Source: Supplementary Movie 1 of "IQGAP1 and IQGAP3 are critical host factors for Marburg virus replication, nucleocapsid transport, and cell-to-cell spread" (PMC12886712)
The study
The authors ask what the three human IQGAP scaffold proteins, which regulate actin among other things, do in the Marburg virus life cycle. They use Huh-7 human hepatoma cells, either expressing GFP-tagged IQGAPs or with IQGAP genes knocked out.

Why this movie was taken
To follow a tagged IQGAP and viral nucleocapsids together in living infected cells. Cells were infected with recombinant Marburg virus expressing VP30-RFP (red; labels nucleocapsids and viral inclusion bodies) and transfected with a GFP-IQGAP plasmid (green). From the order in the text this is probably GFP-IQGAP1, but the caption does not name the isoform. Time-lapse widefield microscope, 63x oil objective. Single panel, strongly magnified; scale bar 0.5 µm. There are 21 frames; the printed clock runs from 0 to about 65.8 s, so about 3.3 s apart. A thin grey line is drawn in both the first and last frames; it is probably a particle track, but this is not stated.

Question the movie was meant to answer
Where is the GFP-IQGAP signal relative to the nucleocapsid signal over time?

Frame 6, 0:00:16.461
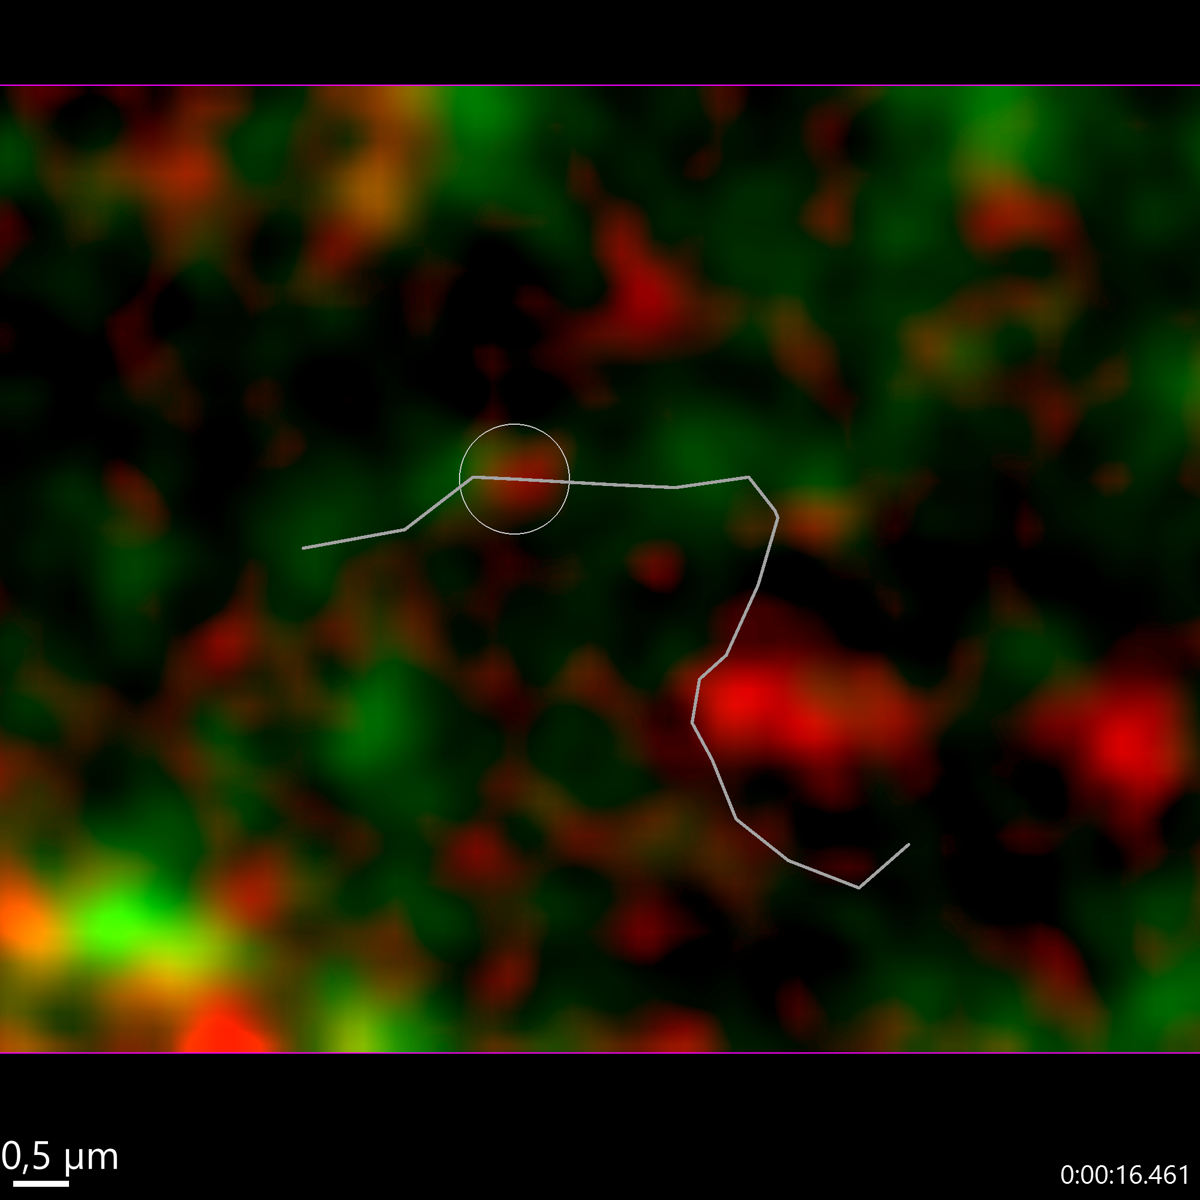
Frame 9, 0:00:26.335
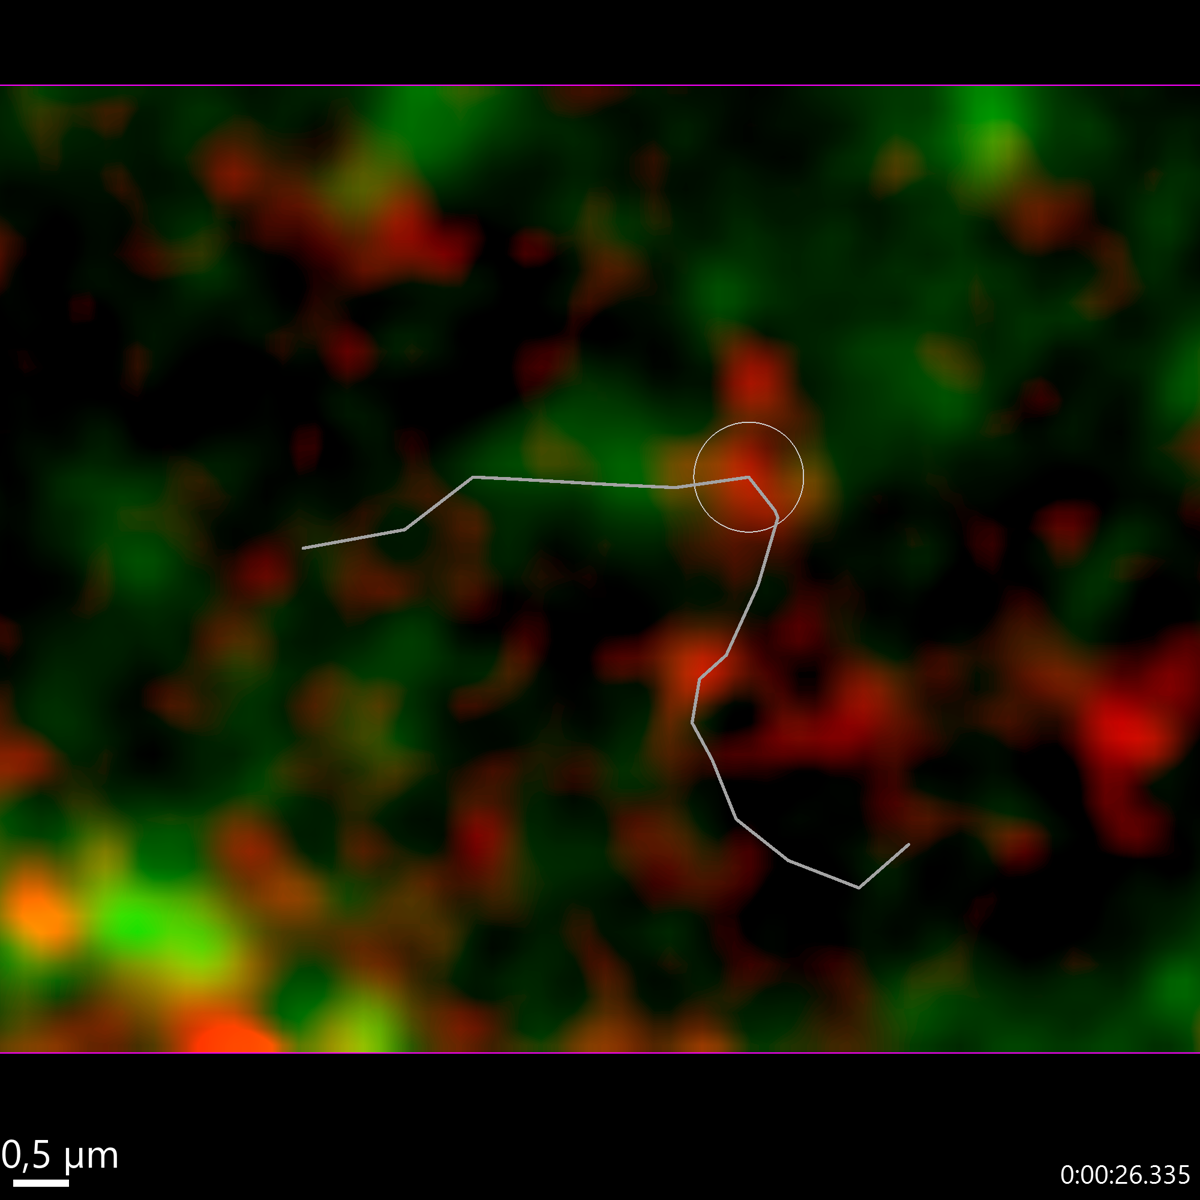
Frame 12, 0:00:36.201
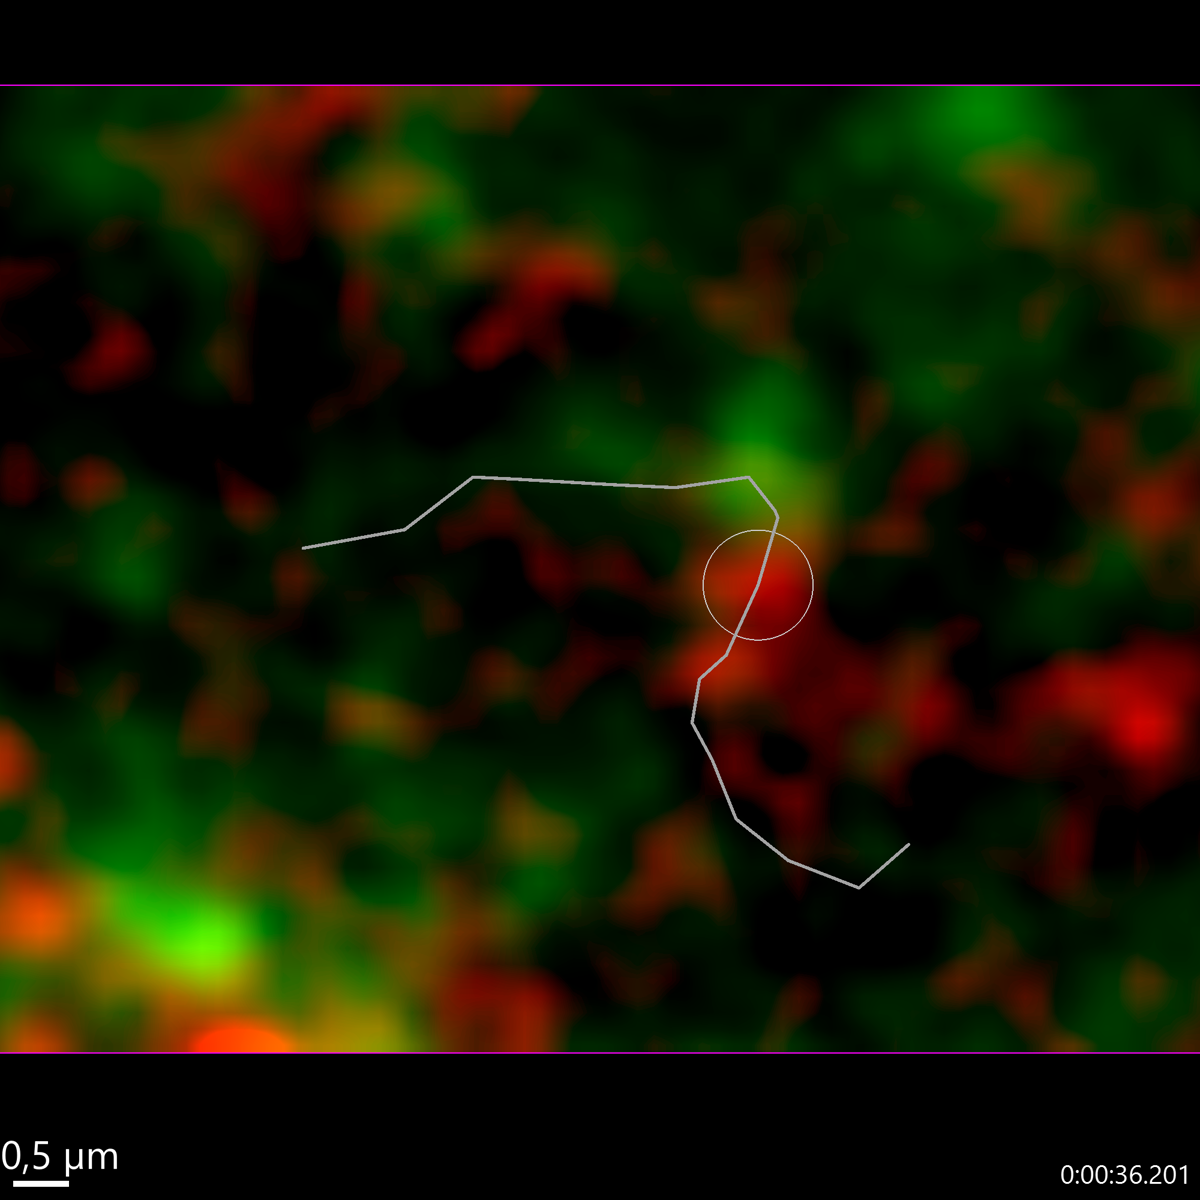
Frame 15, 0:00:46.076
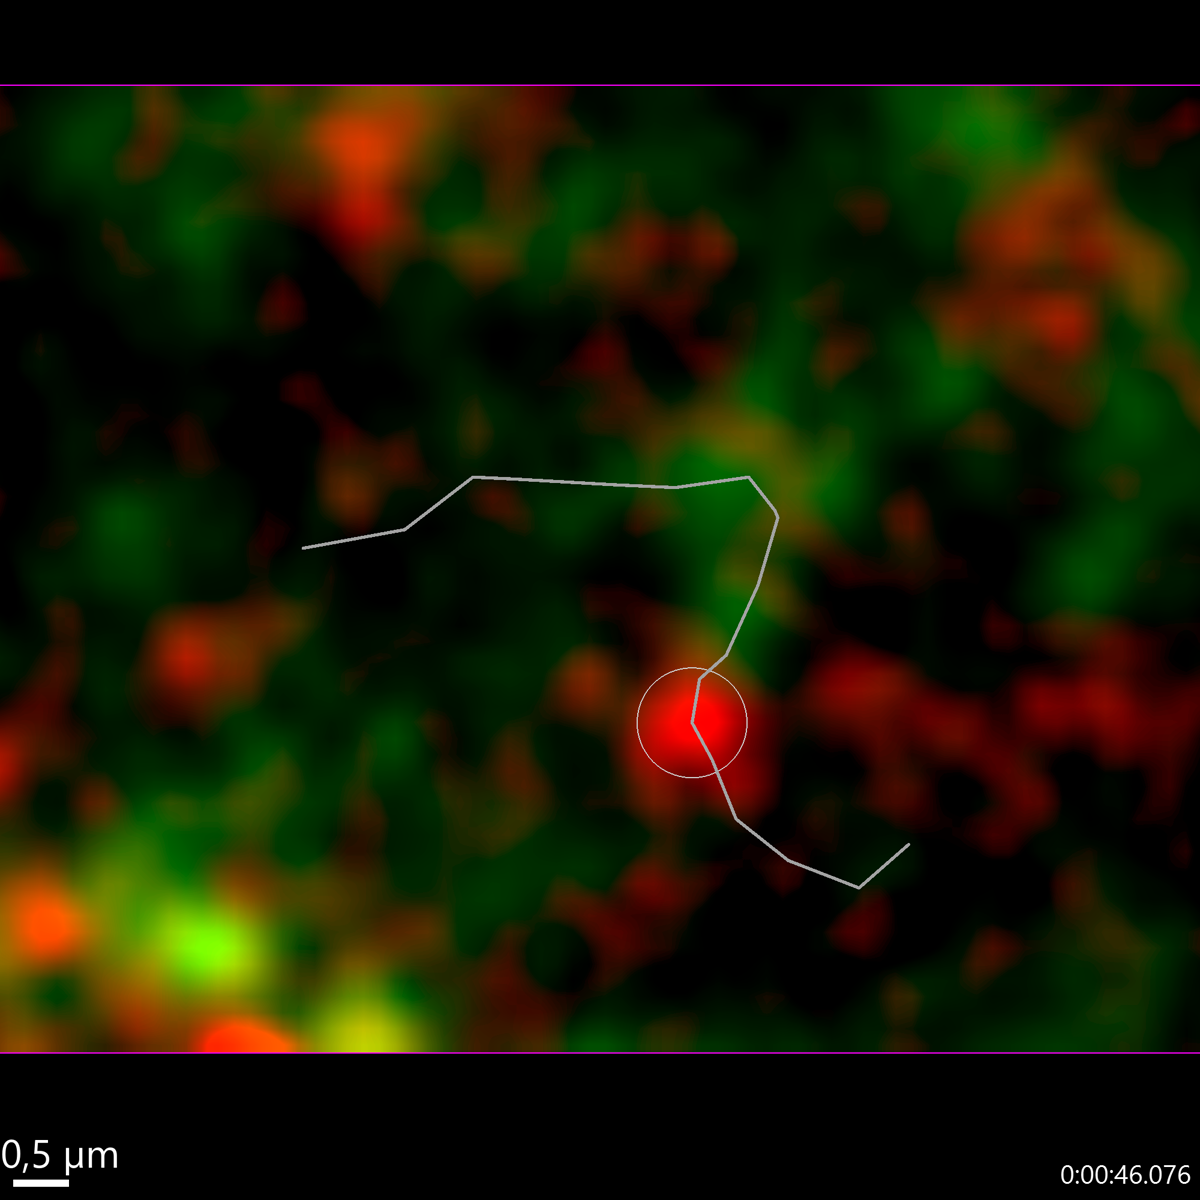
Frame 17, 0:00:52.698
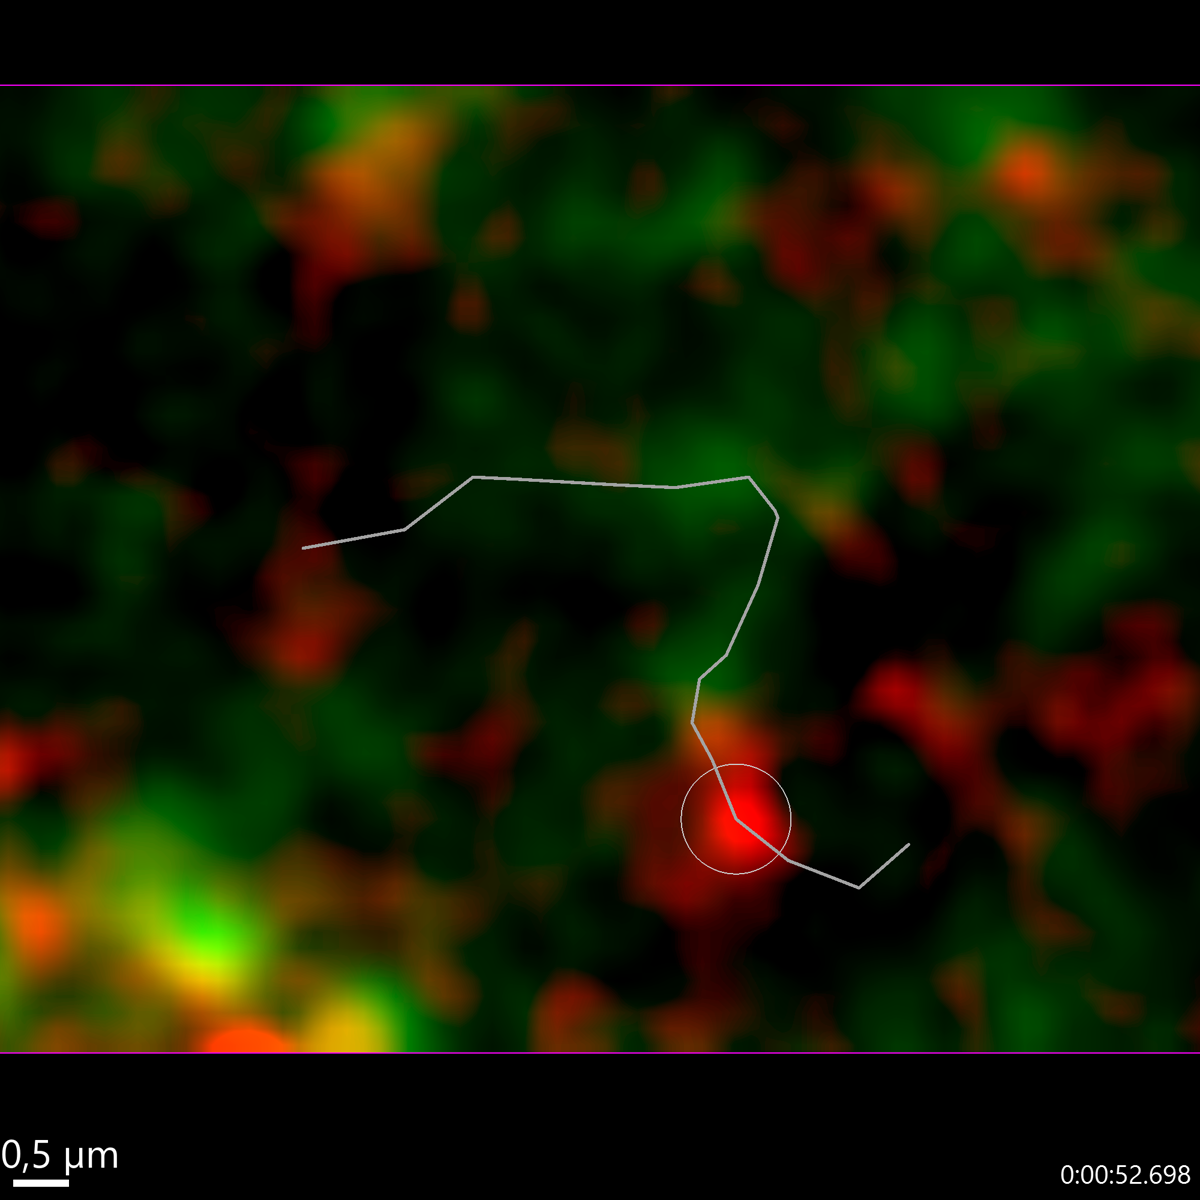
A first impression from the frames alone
The scaffold peaks late and about 1 µm behind the virus, so IQGAP may join older tail actin more than the assembling front. Seen: the VP30 body is mostly free of GFP-IQGAP, and the strongest band lies behind it. In frames 14-15 a gap separates band and virus before the band catches up. In frame 19 the strongest local patch lies where VP30 sat 6.6 s earlier. The notes' measurements put the peak about 5-10 s after passage, with half the gain lost in about 10 s. Comet tails of IQGAP1 behind Marburg nucleocapsids are already reported; the delay is the less expected part. Inference: IQGAP could bind or cross-link filaments after they form, instead of activating assembly at the viral surface. Actin density itself might also peak late, and actin is not labelled.

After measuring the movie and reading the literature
Scaffold trail sits behind Marburg virus, like actin
In one tracked virus core, a glowing trail of the scaffold protein IQGAP peaks about 1.2 micrometres behind the core's centre, but actin trails in two other movies of the paper sit 0.55 to 1.0 micrometres behind theirs, so the movie gives no evidence that IQGAP arrives later than actin.

The test that would settle this, actin and IQGAP in one cell with simultaneous channels, cannot be run: no movie has both. What follows rests on one IQGAP track in Movie 1, one each in Movies 2 and 3, and three actin tracks in Movies 4 and 5.

Marburg nucleocapsids are pushed by actin tails, and IQGAP scaffolds, which bind actin, trail behind them. The first reader saw GFP-IQGAP brightest well behind the virus, some seconds late, and inferred that it joins older tail actin. The observation holds; the inference does not.

Seen: in Movie 1 GFP is low at the virus centre (27), highest near 1.2 µm behind (74) and lowest ahead (19), with a median lag of 7.2 s. Shifted, reversed and frame-shuffled controls reach at most 25 against a real 54.5. The gap in frames 14-15 is at the far end of ordinary spread. The brightest patch lies where the virus nearly stopped; inference: more tail was laid there, or an actin pulse came with the turn, as reported for Ebola.

Is IQGAP later than actin? Actin also peaks behind the virus in 3 of 3 tracks, by 0.55-1.0 µm, about 5-9 s after passage. In 2 of 2 faster IQGAP tracks the lag shrinks to 3.0 and 1.3 s. A tail model with an added fixed delay fits 3 of 3 IQGAP tracks worse at 5-7 s than with none; Movie 4's actin tolerates 0-5 s. So most of the lag is not a waiting time special to IQGAP.

Against this: Movie 1's IQGAP peak is 0.2-0.65 µm further back than actin's, and Movie 1 alone fits as well with a delay up to 3 s. The offset is not constant: Movie 3's is 0.5-0.7 µm. Movies 2 and 3 are other isoforms by text order, and sequential channels could add up to about 0.55 µm in Movie 1.

Best reading: IQGAP decorates the actin tail; the offset is mostly particle length, blur and turnover. Mechanism is untested: nothing here shows whether IQGAP caps, cross-links or promotes filaments. The authors report actin tails in triple-knockout cells, so it is not required for them.

The source paper describes these contrails (Fig. 1D, a check, looks abutting), and a 2014 paper described IQGAP1 comet tails on Marburg nucleocapsids. Only the distances and the limit on delay are added here.

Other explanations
1. Late recruitment to older filaments (first reader). For: Movie 1 fits as well with a delay up to 3 s or a gradual rise of 2-10 s (r 0.81-0.82); IQGAP1 binds filament sides with slow release in vitro. Against: 5-7 s fits worse in 3 of 3 IQGAP tracks, and actin also peaks behind. As a lag of 5-10 s, under 3%; as a lag of up to about 3 s beyond actin, about 12%.
2. Channels taken one after the other. At 0.17 µm/s and 3.3 s per frame this adds at most about 0.55 µm, only if GFP is taken first; the passages read do not state the order. Untestable here. As main cause 8%; as a contributor plausible.
3. Movement along a GFP strand already there. On the last leg GFP is 6-11 before passage and 58 at 7.9 s; shuffled frames lose the effect. A faint patch near 4 µm on the path was present before arrival. About 2%.
4. Noise: excluded for Movie 1, and for Movies 2, 3, 5 and one Movie 4 track.

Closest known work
Nearest: PMC4199773 (opened, IQGAP1 passages). IQGAP1-YFP signals look like comet tails at the rear end of moving Marburg nucleocapsids (its movie S4). Same phenomenon; no offset or lag in the passages read. Left as new here: only the numbers for three IQGAP and three actin tracks, and the limit on delay.
PMC12886712 (source, opened): same trail for three isoforms, in words.
PMC7407605 (opened, passages): pulsing rear-end, Arp2/3-dependent actin tails on Ebola nucleocapsid-like structures, pulses appearing with changes of direction; actin marker, not IQGAP.
PMC11117073 (opened, passages): purified IQGAP1 on filament sides and plus ends; no virus.
PMC12428937 (opened, keyword passages): actin tails direct nucleocapsid transport; IQGAP not in the passages returned.
PMC6923871 (opened): no match for tail or rear.

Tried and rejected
Rejected: noise, pre-existing strand, intensity drift, a fixed 5-7 s delay. Withdrawn from my first draft: that the offset is a fixed distance; Movie 3 does not share it.
Went against my reading or is weak: IQGAP peak in Movie 1 further back than actin; fits with and without delay of up to 3 s cannot be told apart in Movie 1; with no delay, Movie 2 and both Movie 4 tracks need the tail to start 0.75 µm behind the centre, more than half of a 1-µm particle; second Movie 4 track has a weak null (2.7% as large, 3 frames); Movie 5 fits poorly (r 0.50) and has a static actin patch on the path; bootstrap treats frames as independent; Movies 2-5 tracks were smoothed; Movie 2's trail shifts off the drawn line; one or two tracks per movie, chosen by the authors. Searches for IQGAP in other pathogens' tails found nothing closer.

